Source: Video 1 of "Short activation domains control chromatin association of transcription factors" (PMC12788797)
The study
The authors use fast single-molecule tracking in living human U2OS cells to ask what activation domains contribute to how transcription factors move in the nucleus and associate with chromatin.

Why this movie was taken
It is an example of the raw tracking data. The cell stably expresses a synthetic transcription factor: VP16 activation domain, HaloTag, estrogen-binding domain, six synthetic zinc fingers and V5 tag. For standard tracking, cells were induced with 1 µM estradiol for 12-16 h and sparsely labelled with JFX650-HaloTag ligand; spots are labelled molecules. HILO illumination, 639 nm, 2 ms strobes, 7.48 ms frames, 0.16 µm camera pixels; 405 nm light between frames was added in later phases to reactivate dark dye. Single panel. Tracks are overlaid, coloured by mean jump length (brighter colour = faster). Overcrowded frames and detections outside a curated nuclear mask are excluded from analysis. Caption says real time; no clock or scale bar is visible in the two frames checked, and how movie frames map to camera frames is not stated.

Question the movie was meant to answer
Can individual molecules be detected and followed in the nucleus, and how do they move?

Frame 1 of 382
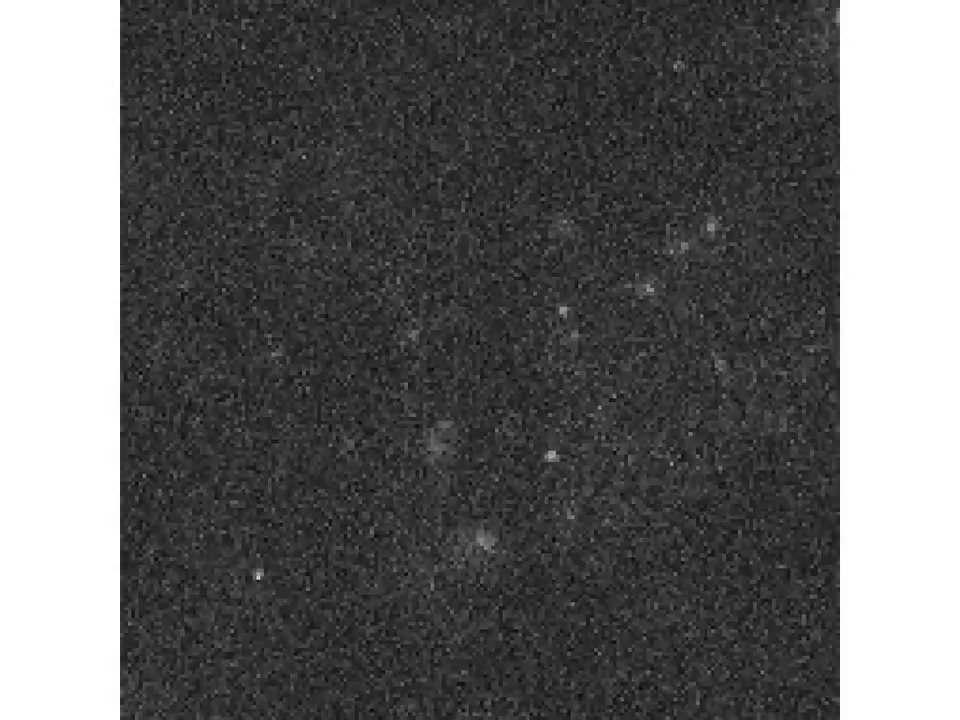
The system is a synthetic transcription factor searching the nucleus of a living U2OS cell. Its six zinc fingers read DNA, and its VP16 activation domain, in other work, binds coactivators such as Mediator and p300. Estrogen-binding domains typically hold a fusion protein inactive with Hsp90-type chaperones until hormone releases it. After 12-16 h in estradiol, much of this factor is therefore probably nuclear and able to bind DNA.

Such factors normally alternate between diffusion, brief nonspecific DNA contacts and longer binding. A freely diffusing molecule should move a few tenths of a micrometre between 7.48 ms exposures, whereas a chromatin-bound one should only jiggle with the chromatin. The experiment uses that difference to ask whether the activation domain, as well as the zinc fingers, affects chromatin association.

At this moment roughly a dozen labelled molecules are detectable, sparse enough that most stand apart; the unlabelled or dark majority is unseen. A few are compact, so they lie near focus and moved little during the 2 ms strobe, while others form broader, fainter patches, probably above or below focus. One frame cannot separate bound from diffusing molecules. No tracks are drawn yet and no nuclear edge is visible, so some spots, especially outlying ones, may be cytoplasmic.

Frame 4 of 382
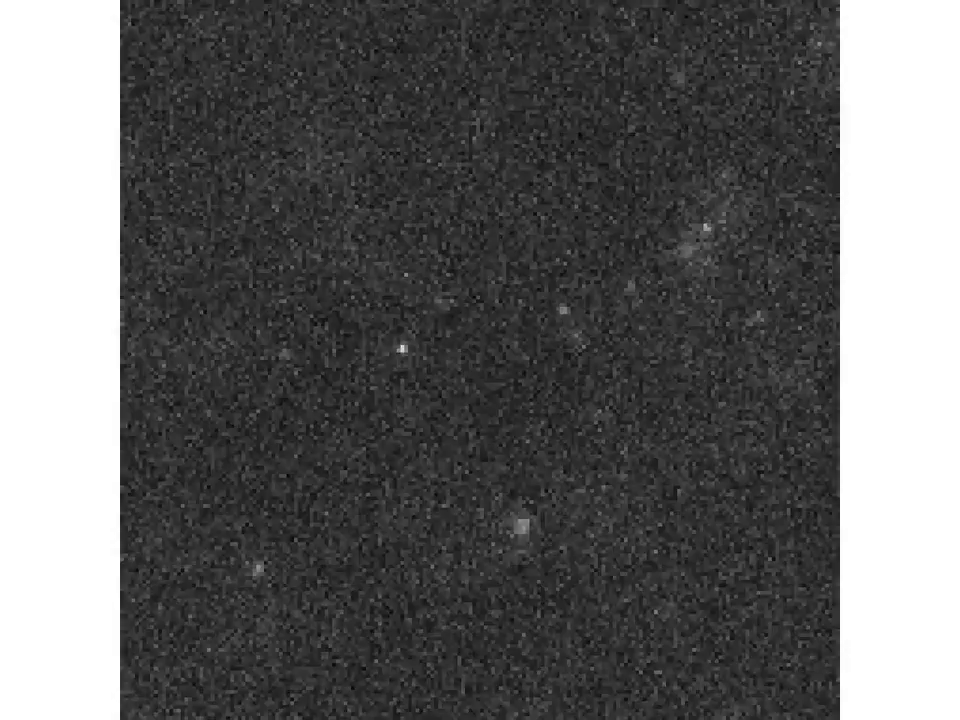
The factor population now separates into molecules that hold their place and molecules that do not, as expected if some are held on chromatin while others diffuse. One central molecule and one in the upper-right group stay within about a spot's width throughout, so they are probably chromatin-associated. Four frames, about 22 ms if each is one camera exposure, cannot distinguish specific zinc-finger binding from a brief nonspecific contact, or show whether VP16 helps.

Another molecule becomes sharp left of centre, shifts by about 0.4 µm, then barely moves. A faint spot was already close by, so it may have come into focus and slowed, perhaps by engaging chromatin, although dye recovery from a dark state is also possible. A bright, sharp molecule below centre shifts about 0.35 µm in a single frame, several times more than the central molecule ever does, so it is probably diffusing; it then vanishes. Bleaching, blinking or escape from the thin focal volume would each explain the loss, so it is not evidence of unbinding. The broad patch near it shifts and sharpens, consistent with a mobile molecule changing depth, though its identity between frames is uncertain.

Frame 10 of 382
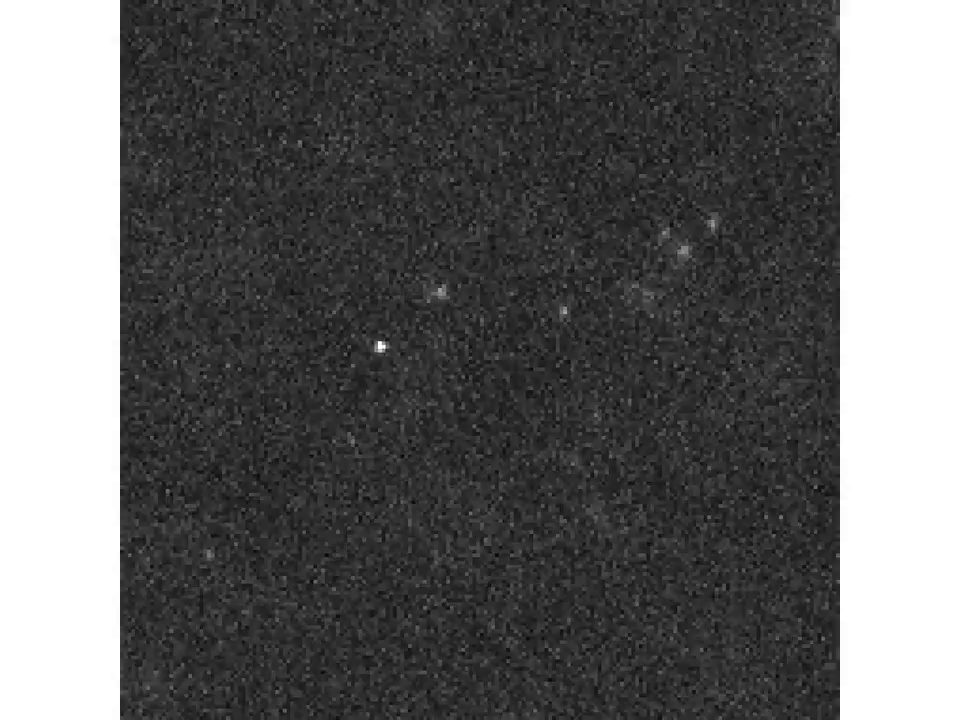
The factor now shows a continuum of mobility rather than a simple split between bound and free. The central molecule still sits within about a spot's width after ten frames, roughly 67 ms if each is one camera exposure, and two in the upper-right group are similarly confined; these are the best candidates for chromatin association. A third nearby wanders slightly more. Their proximity alone does not show a VP16-driven hub.

The molecule left of centre corrects my earlier suggestion that it had engaged chromatin. If it is one molecule throughout, it travels about 0.9 µm in six frames, too far for chromatin jiggling, and it blurs and then sharpens, consistent with diffusion through focus. That pace lies within the 1-10 µm²/s reported for mobile nuclear receptors in U2OS cells (PMC11723585). Just above it, a molecule becomes sharp and holds for three frames, perhaps after a short binding event or an arrival into focus.

The patch below centre spreads and disappears, probably a mobile molecule leaving focus. Central's close neighbour fades in place, compatible with bleaching, blinking or release.

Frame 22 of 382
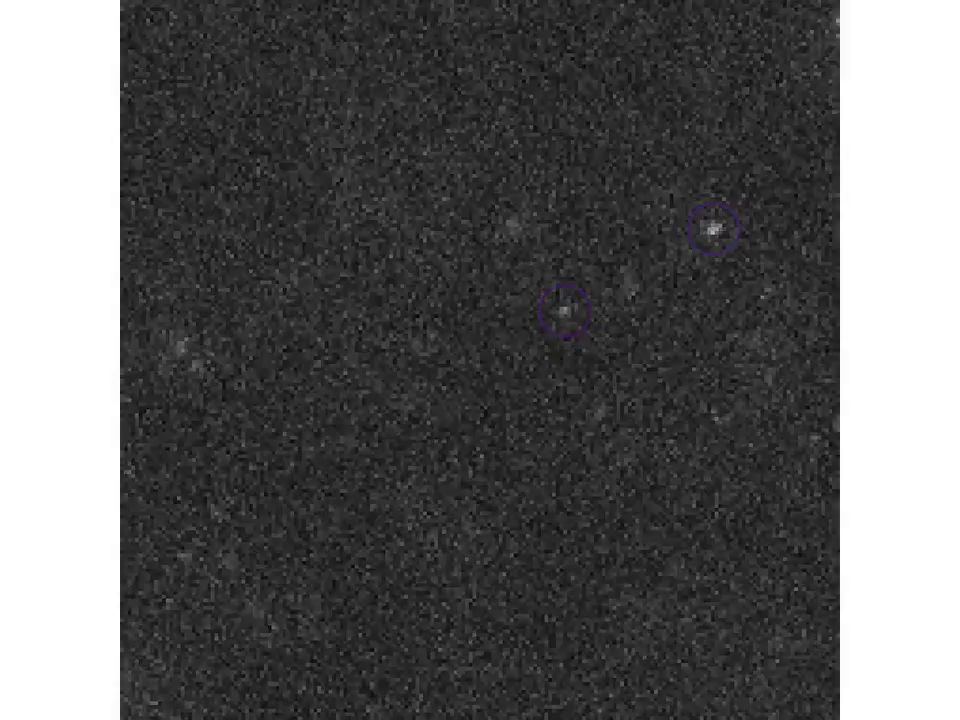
The factor's slow population now stands out, with two sites staying occupied while mobile molecules come and go. Tracks are drawn from frame 11, probably because the crowded opening frames were excluded. The central molecule and the outermost of the upper-right group hold position through frame 22, about 157 ms if each frame is one camera exposure, and their tracks are marked as slow. This strengthens the case for chromatin association but does not reveal whether the zinc fingers, VP16 or both hold them. A neighbour in that group dims, then a spot reappears at its site, perhaps a blinking bound molecule or a new arrival.

The pair left of centre each drift about 0.7-0.8 µm over eight to eleven frames, so the upper one, which I suggested might be briefly bound, looks more like a slow mover. The lower one makes larger back-and-forth jumps, as in ordinary diffusion. Both then vanish, for reasons that remain ambiguous.

Farther left, a molecule in view from frame 15 to 18 is the freest yet: if it is one molecule, it moves about 0.8 µm over two frames and then 1 µm in a single frame. It stays sharp because the 2 ms strobe limits motion blur, so compactness alone is not evidence of binding.

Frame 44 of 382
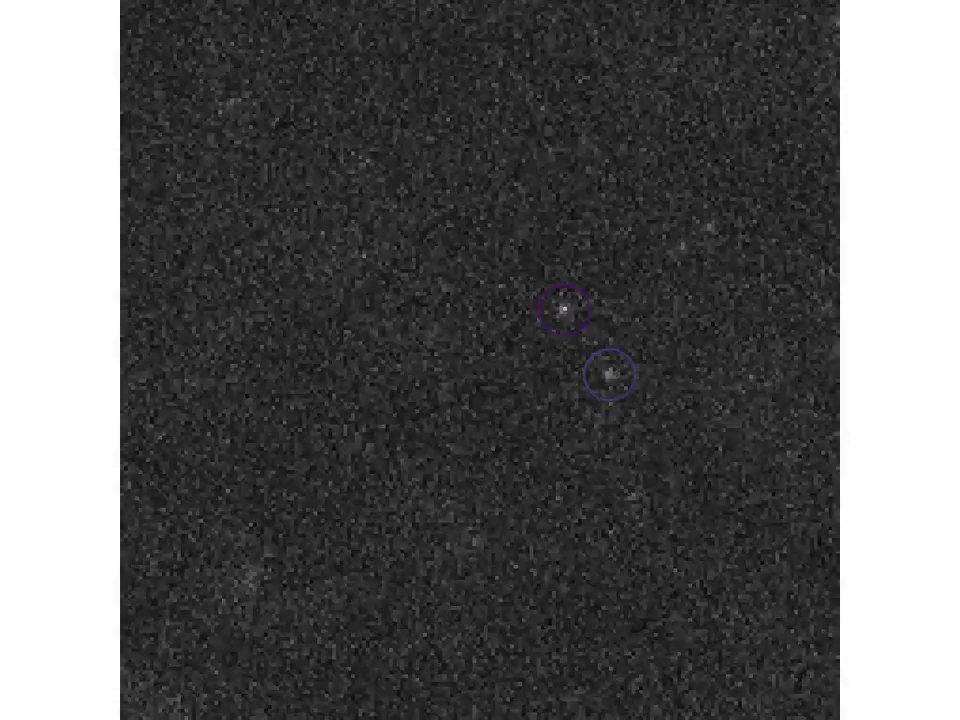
The factor is now seen mostly through its slow molecules. The central one moves less than about 0.1 µm over these 22 frames and has stayed at one site for about 0.32 s if each frame is one camera exposure. Its spread does not grow with time beyond localisation error, which is hard to explain by free diffusion and fits attachment to chromatin, though it need not be at a specific zinc-finger site. The outer upper-right molecule is looser, wandering within about 0.4 µm, perhaps because it makes repeated brief contacts or sits on more mobile chromatin. It then dims and loses its track, but a faint spot remains there, so the lost track does not show unbinding. A neighbour's site lights up faintly again, favouring a blinking bound molecule over repeated arrivals.

By contrast, a molecule that appears below centre at frame 35 travels about 2 µm in nine frames while staying sharp, starting with jumps of about half a micrometre per frame, so it is diffusing freely within focus. Its approach to the central molecule is probably chance. Few others remain visible compared with the start, probably because dyes have bleached or gone dark, rather than because the factor has left.

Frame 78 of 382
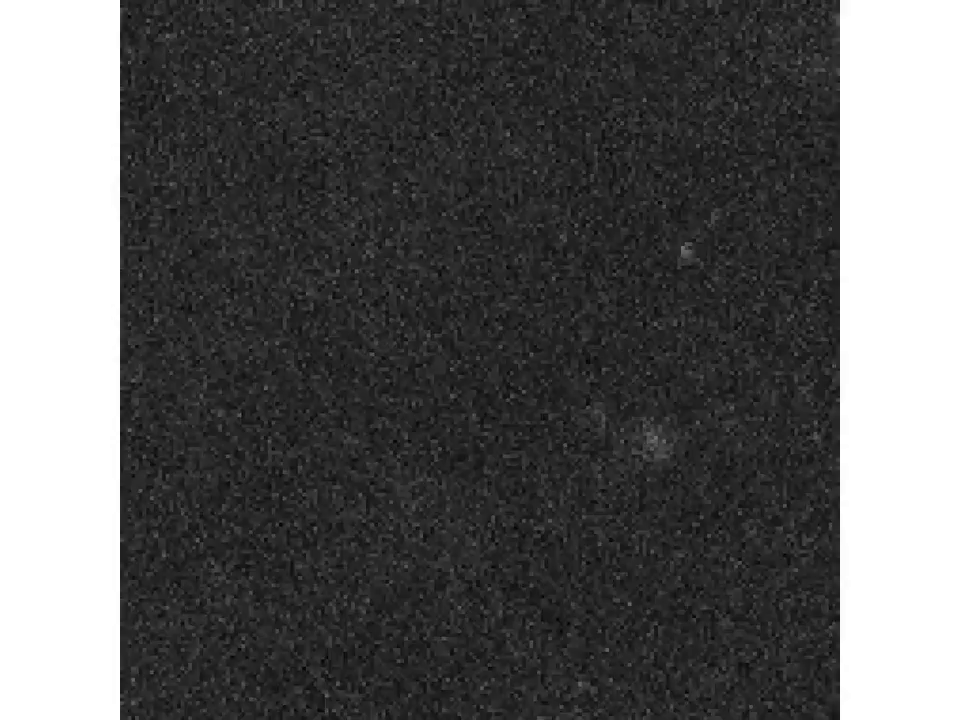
The factor's best-supported chromatin-bound molecule has gone from view, while a second site takes over as the steady one. The central molecule, detected in place for about 0.33 s, is lost in one step after frame 45 and does not return. Bleaching, a long dark state or release could each explain this, so 0.33 s is a lower bound on its time at that site rather than a binding lifetime.

The inner upper-right site, visible on and off since frame 1, shows a molecule repeatedly through frame 78, a span of about 0.58 s if each frame is one camera exposure. It stays within roughly a spot's width and earns a slow track. Between bright spells the site stays faintly above its surroundings, so one chromatin-associated molecule with an unsteady dye is the simplest reading, although successive molecules at one favourable site are not ruled out.

The outer upper-right molecule, now faint, seems to drift roughly 0.8 µm outward by about frame 70, more than a firmly chromatin-held molecule should. The molecule diffusing below centre is followed to about frame 49, then lost. Others appear in single frames, as expected for diffusion through a thin focal volume or for dye blinking, and the broad patch below the slow site is probably an out-of-focus molecule.

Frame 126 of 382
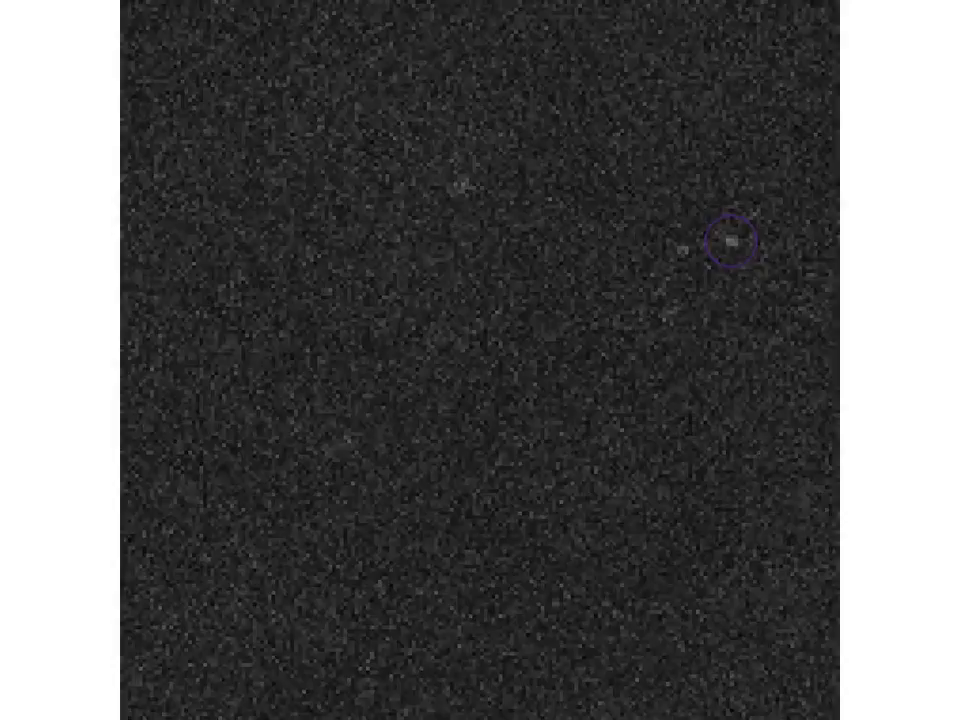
The factor again shows two kinds of behaviour: a mobile molecule crossing the focal plane, and several slow ones around the inner upper-right site. Left of centre, a bright molecule is followed in every frame from 86 to 102, jumping about 0.3 µm per frame and doubling back, so it ends only about 0.8 µm from where it began. It moves about 1.2 µm in the first eight frames. That fits diffusion of a few µm²/s, within the mobile range reported for nuclear receptors in U2OS cells (PMC11723585), so no DNA contact is needed to explain it. It then dims and is lost.

The inner upper-right site keeps lighting up within about 0.15 µm, extending its occupancy from frame 1 to 126, about 0.93 s at one exposure per frame. This favours a chromatin-held molecule with a flickering dye, though repeated binding remains possible.

About 5 µm below it, another slow molecule is tracked almost continuously from frame 96 to 119 and creeps about 0.6 µm, looser than the inner site. One just outside the inner site holds within about 0.25 µm from frame 118 to 126. Almost nothing is detectable at frame 110, yet signal returns nearby, so dark views do not mean empty chromatin.

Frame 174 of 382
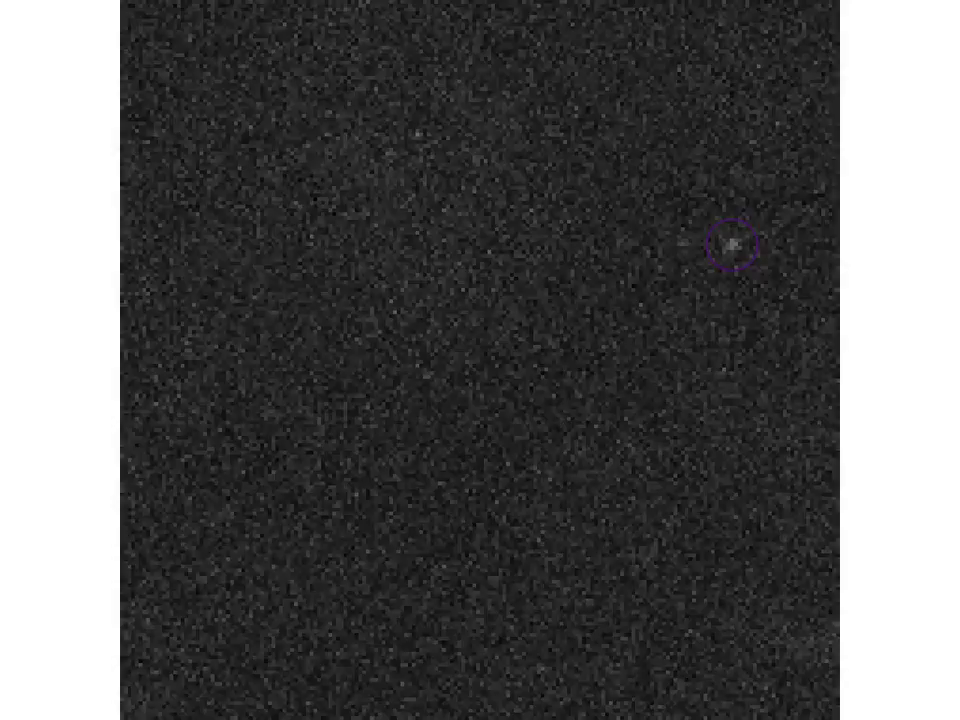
The factor's most persistent detectable population is now just outside the inner upper-right site, where a molecule is seen in nearly every frame. It roams over about 0.8 µm between frames 132 and 170 (about 0.28 s at one exposure per frame), far looser than the 0.25 µm it showed before, then holds within 0.1-0.2 µm from frame 172 to the end. It could be making repeated brief DNA contacts before a firmer one, or riding chromatin whose mobility changes. Its gaps last only a frame or a few, so one molecule is the simplest reading.

The inner site is clearly occupied through frame 134, then dims until about 160 without falling to background, and brightens again in the same place from 161 to 173. That favours a molecule that stayed put while its dye weakened.

In the upper centre, a molecule followed almost every frame from 146 to 169 moves about 0.25 µm per frame and shifts 1.8 µm between frames 150 and 166. It is one diffusing molecule, not a series of separate bound ones, even though its track is graded as fairly slow. Farther to the left, a bright molecule lasts only three frames (160-162) and moves little. It carries no track, so it may lie outside the nuclear mask.

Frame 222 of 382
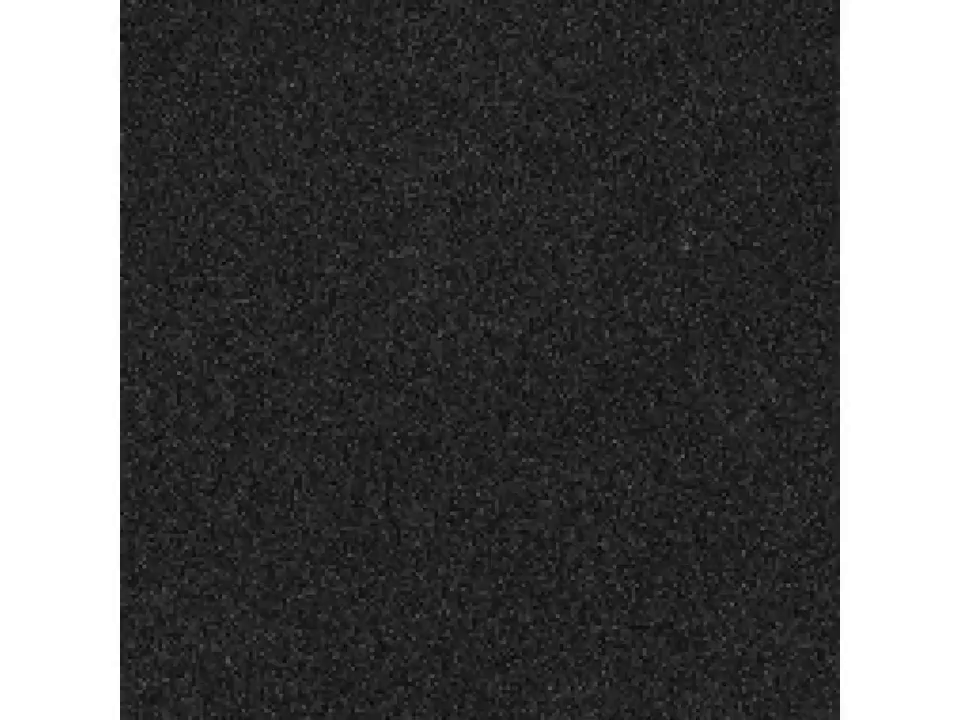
The factor's chromatin association is now best seen at two neighbouring sites in turn. The outer upper-right molecule is bright and steady: it shifts about 0.2 µm between about frames 180 and 182, then stays within localisation error to frame 195, which favours chromatin tethering after its earlier roaming. It is lost in one step at frame 196, through bleaching, blinking or release.

The inner site is lit at 175-183, 187-195, 197-204 and clearly again at 208-214, then faintly through 222, all within roughly 0.2 µm, and its tracks are mostly graded slow. The track at 195-201 is at this site, where a molecule was already visible, so it does not mean the outer molecule moved there. Its position matches that of frame 1, so the occupancy spans about 1.65 s at one exposure per frame. A chromatin-held molecule with an unsteady dye remains simplest, but successive molecules are not excluded, so 1.65 s is not a residence time.

Elsewhere, brief molecules, including a bright one at lower right and another left of centre at 217, fit passage through focus or blinking.

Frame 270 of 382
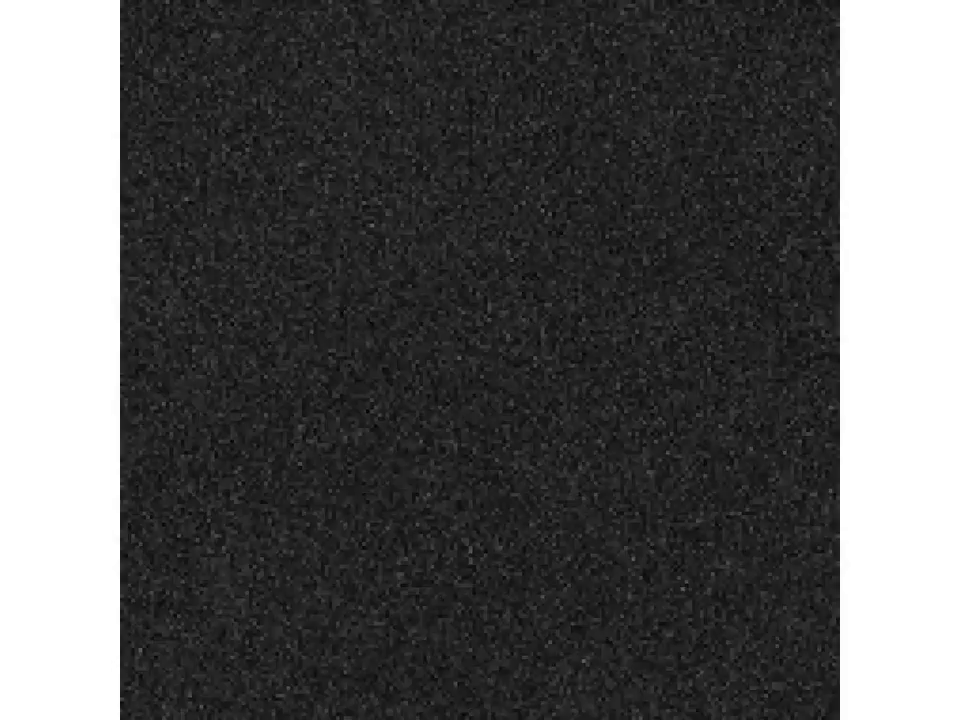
The factor is held most convincingly yet at the inner upper-right site. The molecule there goes from barely detectable at frame 222 to clear at 223-239 and again, brighter, at 244-259, its average position shifting only about 0.1 µm between those spells (about 0.27 s at one exposure per frame). Even slow free diffusion at 1 µm²/s would typically carry it about 1 µm, so attachment to chromatin is the best explanation. It dims for four frames from 240 and again from 260, then returns faintly in the same place from 263 to 269, so neither dimming was permanent bleaching if this is one molecule. These switches are too abrupt for the slow motion of chromatin through focus, so an unsteady dye is the likelier cause. The site's occupancy now spans about 2 s, still possibly by successive molecules.

About 2.7 µm below, a fainter molecule is tracked as slow from 226 to 230 and reappears within about 0.2 µm at 239-250 and 265. It is probably a second held molecule, dimmer because it is out of focus or weakly emitting. Molecules left of centre and far at lower left appear only briefly, so their mobility cannot be judged.

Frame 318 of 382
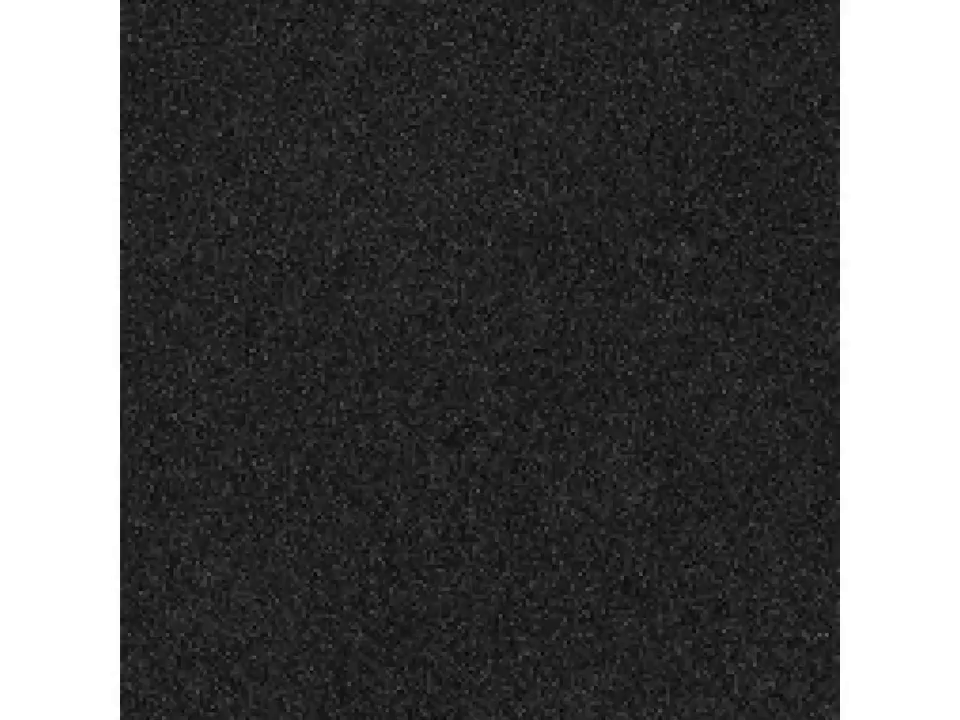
The factor is again visible at the inner upper-right site, so the signal that faded by frame 270 need not have meant departure. Faint signal returns from 271, and a clear molecule tracked as slow stays within about 0.1 µm from 281 to 287 and in almost every frame from 293 to 317 (about 0.27 s overall at one exposure per frame), as expected for attachment to chromatin. Return to the same place favours a held molecule whose dye dimmed; a new arrival at a favoured site remains possible. The occupancy now spans frames 1-317, about 2.4 s. At 318 only a very faint patch remains, too weak to localise, though the site is still slightly brighter than its surroundings.

About 2.7 µm below, faint spots from 291 to 310 fall within about 0.2 µm of the earlier slow molecule, as expected if a second molecule is also still held there.

A lower-left molecule is visible from 301 to 308 and moves about 1.2 µm, so it is mobile. It carries no track, like earlier molecules in that area, so it probably lies outside the nuclear mask and may be cytoplasmic.

